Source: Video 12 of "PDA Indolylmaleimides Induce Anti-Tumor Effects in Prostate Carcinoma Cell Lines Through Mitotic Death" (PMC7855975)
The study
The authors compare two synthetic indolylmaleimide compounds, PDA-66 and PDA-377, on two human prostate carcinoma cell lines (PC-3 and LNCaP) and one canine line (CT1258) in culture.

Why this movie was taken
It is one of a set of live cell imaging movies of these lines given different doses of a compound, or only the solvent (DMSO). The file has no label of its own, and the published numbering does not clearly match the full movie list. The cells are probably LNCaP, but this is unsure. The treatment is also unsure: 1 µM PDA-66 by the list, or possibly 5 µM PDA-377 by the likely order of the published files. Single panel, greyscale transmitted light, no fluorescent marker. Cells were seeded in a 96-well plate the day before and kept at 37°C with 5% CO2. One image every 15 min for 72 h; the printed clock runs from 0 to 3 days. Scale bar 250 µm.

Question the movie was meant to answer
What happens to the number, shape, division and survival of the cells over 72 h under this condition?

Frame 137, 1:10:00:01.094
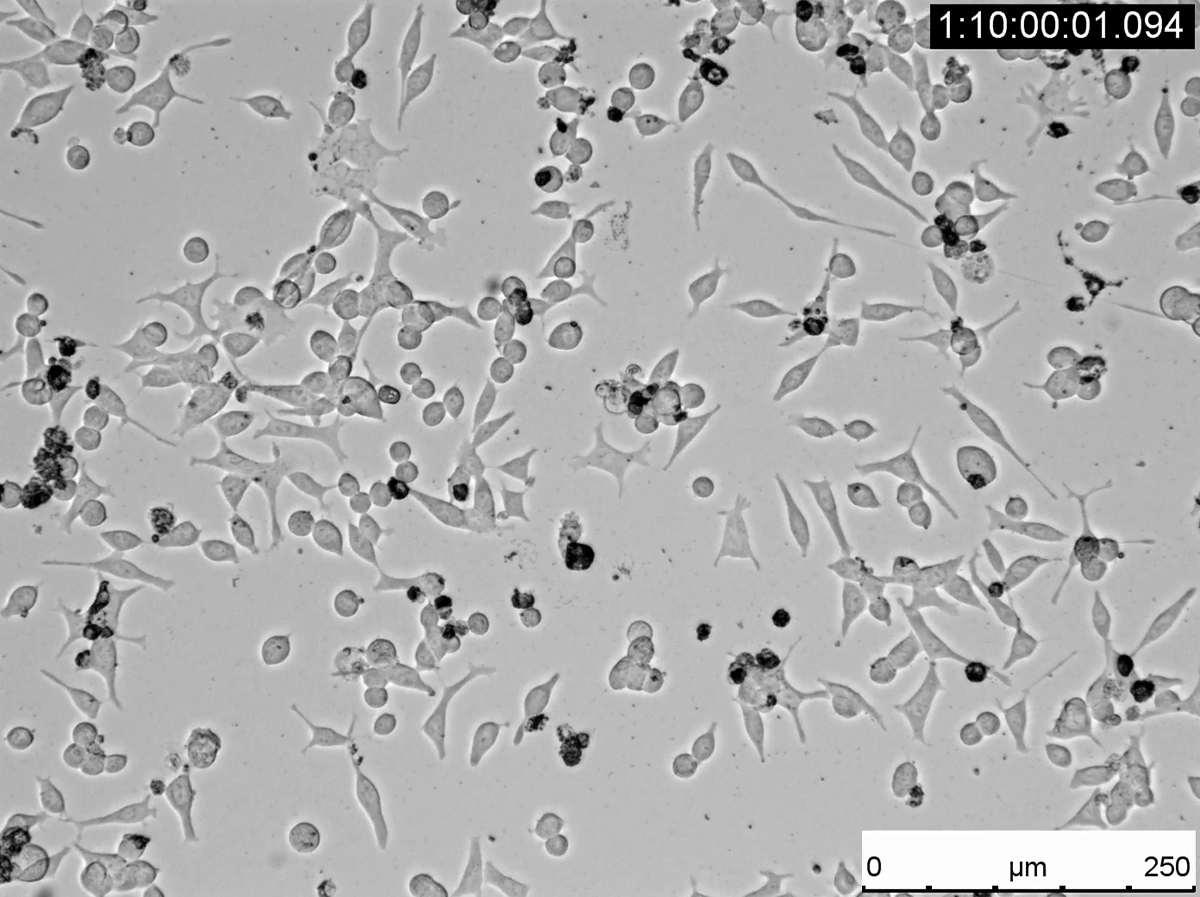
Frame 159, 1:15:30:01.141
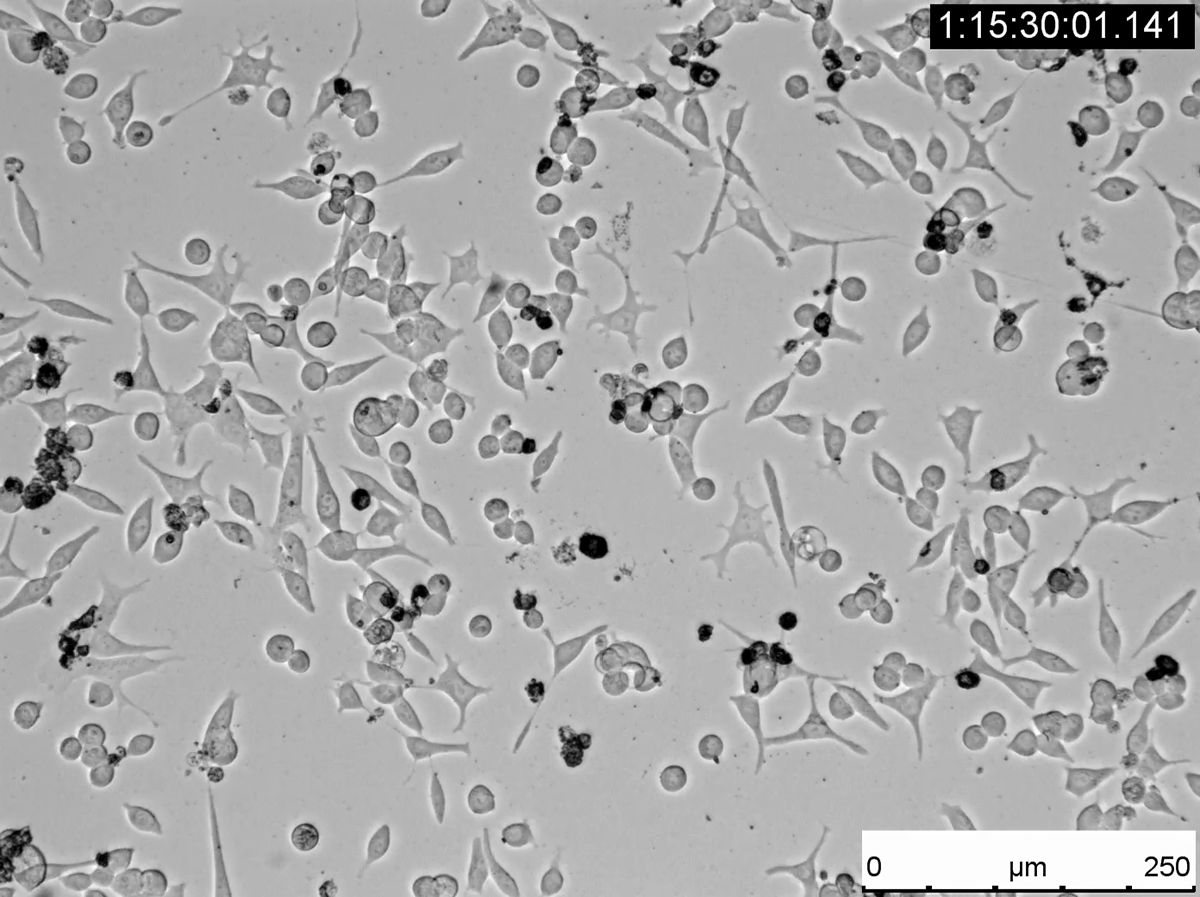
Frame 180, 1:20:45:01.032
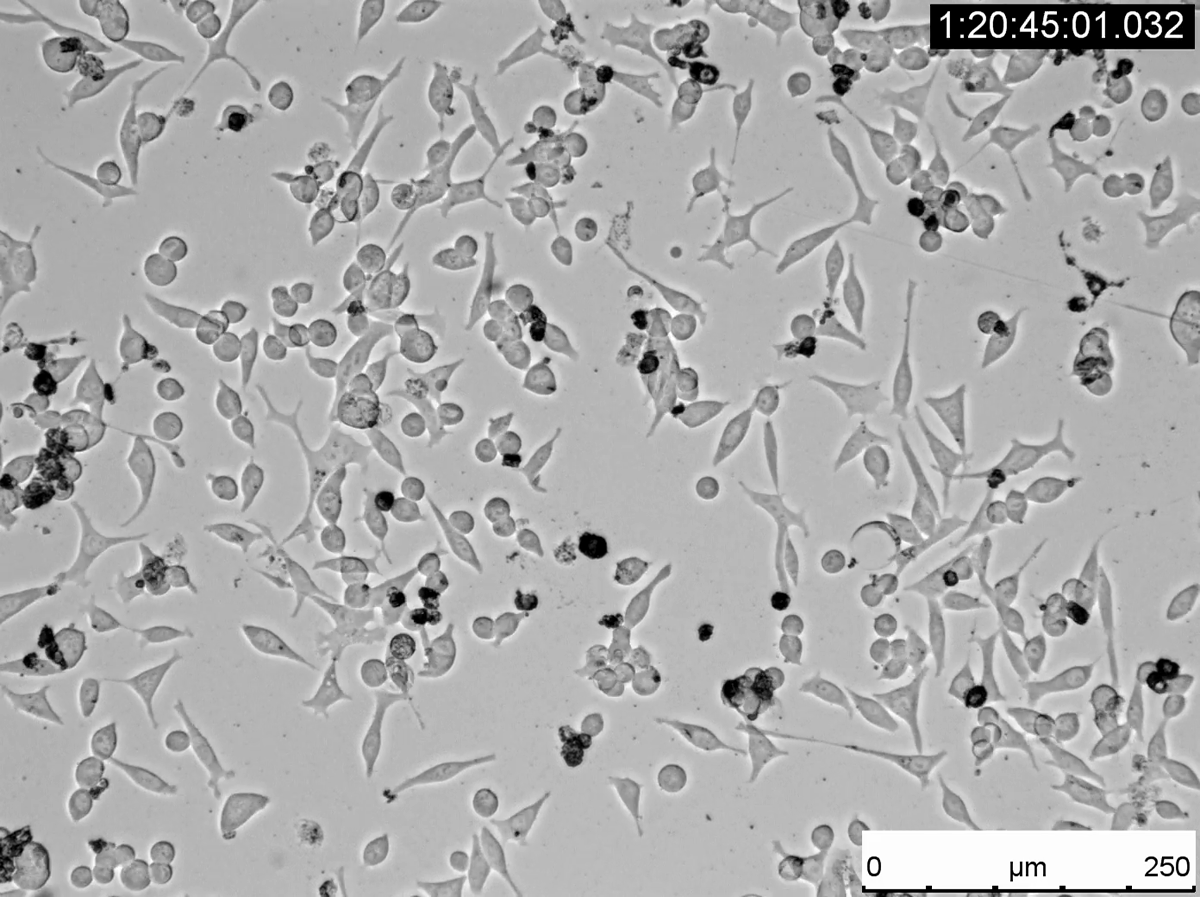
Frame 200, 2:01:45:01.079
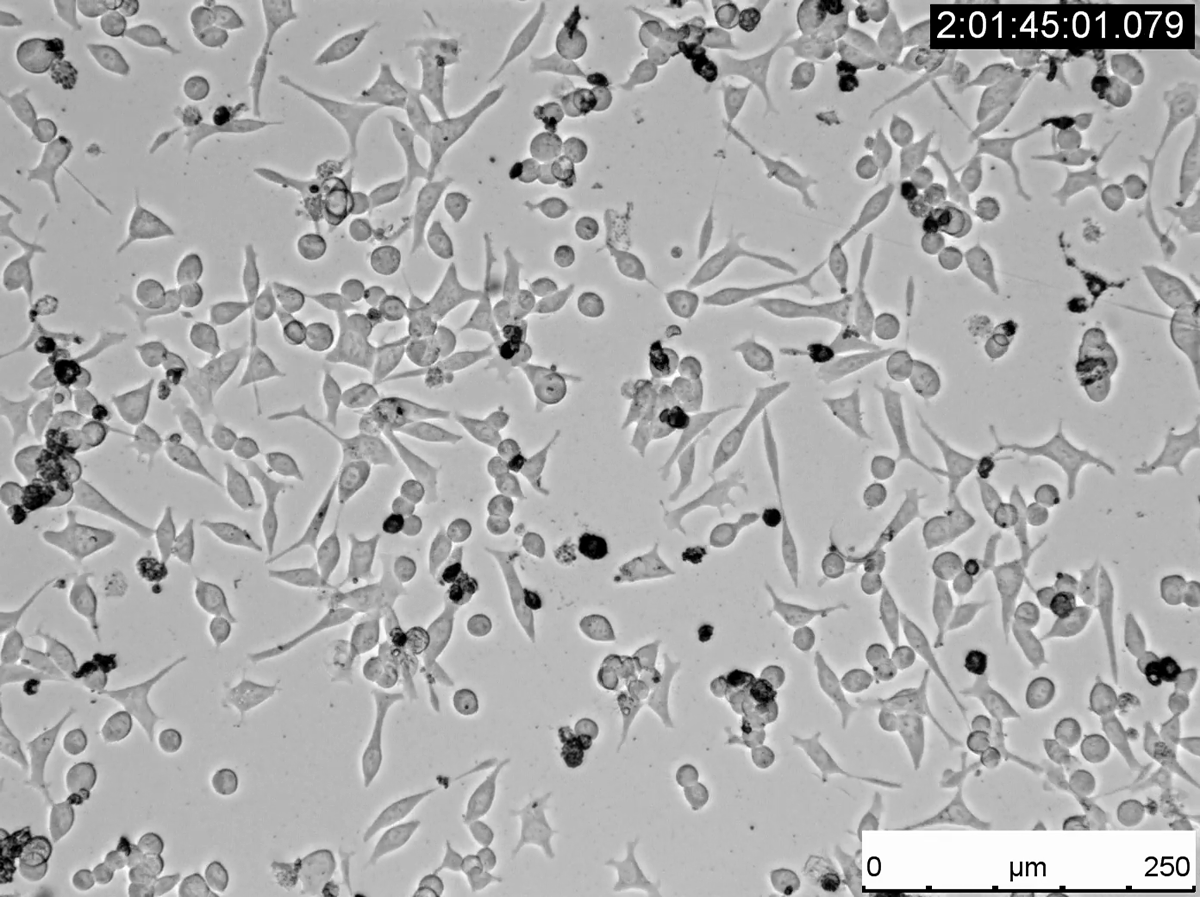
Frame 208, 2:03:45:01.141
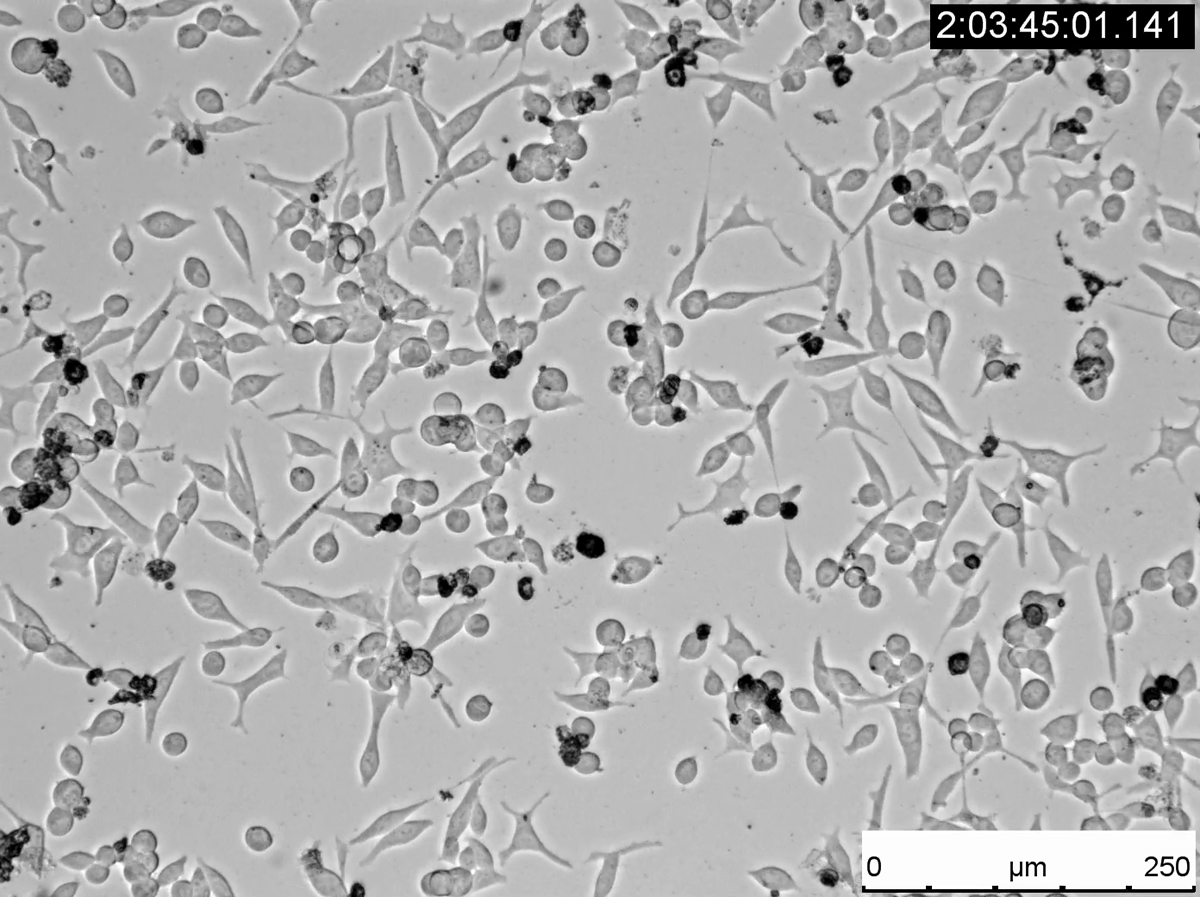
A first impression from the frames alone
Recurrent cell-in-cell-like figures: smooth round bodies enclosed within larger round cells, possibly entosis. Frames show several large spheres with a sharply outlined round inclusion. One is the cluster cell with a rounded inclusion at about 37-41 h. Another is a clear ringed sphere inside the corpse-bearing clump at about 33-45 h. Left of centre, ring-bounded bodies hold dark contents at about 55-62 h. Established knowledge: matrix detachment or mitotic rounding can drive one epithelial cell into another (entosis), and this culture is full of weakly gripping cells held by cell-cell adhesion. Inference: some cells here may be invaded or engulfed alive, and some of the 'large granular' and 'tolerated inclusion' cells in the notes could be stages of one process. Stacking of spheres in transmitted light is the main alternative.

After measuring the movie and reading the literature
Cell-inside-cell look is often stacked cells
Of five places where one prostate cancer cell seemed to contain another body, three came apart as overlapping neighbours, and two, probably one dying giant cell, kept a small dark body whose position could not be settled.

What cannot be tested comes first: there is no depth information, membrane label or two-colour mix, so inside and outside cannot be proved. What can be tested is whether the bodies come apart. Of five figures followed, three did and two did not. None of the five showed a living cell entering another.

The clearest bull's-eye, an added case, has a black corpse beside a round cell at f121-133, within its outline at about f134-160, and back at its edge by f164-169. The fraction of corpse pixels inside the host circle goes from 0.23-0.47 to 0.89-1.00 to 0.54-0.88; the corpse is clearly separate at f221-229. A corpse cannot invade, so it most simply lay over or under its host, though about 6.5 h within the outline suggests it was stuck there.

The sphere in the upper cluster forms when neighbours draw together at f143-145 and resolves into separate cells at f157-158. The clear sphere in the corpse clump is an ordinary round cell at the clump edge by f177-190. Crossing outlines are visible at high zoom. In Video 4, probably the solvent control, similar rings form and change partners at one clump at f258-289, so the look probably needs no drug. One clump in one control is thin support.

The two exceptions may be one cell. A giant cell left of centre keeps a compact dark body for about 27 h and becomes granular. The dark core is about 3-6 µm across, against about 19 µm for a round neighbour, so it is not a whole live cell by its visible size. It often lies at the margin and seems to grow from a dot. Later, at f221-250, a thick-ringed body with dark contents moves out of its clump and back with its contents, then becomes a granular ball at f251-252. That is a likely dying cell and probably the same giant, but the link through f218-221 is inferred. Uptake of debris is possible; attachment to the surface is equally open.

Automatic censuses failed their positive control. Their higher enclosed count in Video 13 (500 of 7134, against 61 of 5358 here) is reported but not used.

The source paper's morphology figures and the passages read describe multinucleate and apoptotic cells, not cell-in-cell figures. Entosis after mitotic disruption is already known. Nothing new is established here.

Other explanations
1) Uptake of dead material by cell C. For: body kept about 27 h; cell becomes granular. Against: body often at the margin (f97-107, f149), grows from a small dot at about f76-95, no entry seen; could be stuck on the surface or be drug-darkened material. About 0.35 for C, low elsewhere.
2) Entosis of a live cell. For: rounded, weakly attached, clumping cells; C and D keep their contents; C and D may be stages of one cell's history, as the reader suggested for his granular cells. Against: 0 of 5 entries seen; the body in C is about 3-6 µm, too small for a whole live neighbour of about 19 µm (though only the dark core was measured). About 0.05 for any one figure.
3) Multinucleate or vacuolated dying cell with internal outlines. For: paper reports giant multinucleate cells; D ends as a granular ball. Against: does not explain A, B, E. About 0.5 for D.
4) Sharpening or compression. Could exaggerate rims; cannot make bodies separate.

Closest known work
Nearest paper opened with content: PMC11059358, a review that cites mitotic entosis, entosis with Taxol, Plk1 inhibitor or abiraterone, and entosis of aneuploid cells. Same: treated, rounding adherent cancer cells. Differs: real internalisation there, none shown here.
PMC5505699 (mitotic entosis; queried for prostate lines, drugs, time-lapse and vacuole with no match; known here from its abstract).
Liu et al., nintedanib and entosis in prostate cancer cells (PMC6396220): not available, known only from its title in the review.
PMC12524069 (abstract only): two-colour entosis assay, the missing test.
Left as new: nothing established.

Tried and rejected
Two field-wide enclosure scores failed the visible positive case E (first score at most 0.69, second 0.54-0.92 while enclosed). Their outputs, for the record: the first averaged 0-1 enclosed bodies per frame; the second found 61 of 5358 enclosed observations in Video 12 and 500 of 7134 in Video 13. The higher value in Video 13, and some runs of 12-26 frames there, would go against a pure chance-overlap reading if the score were valid; those runs were not individually checked. Ring fit for B failed. Dark-body track for C merged or was lost after f149. A large sphere with inner detail in Video 13 is a spread cell that rounded up.

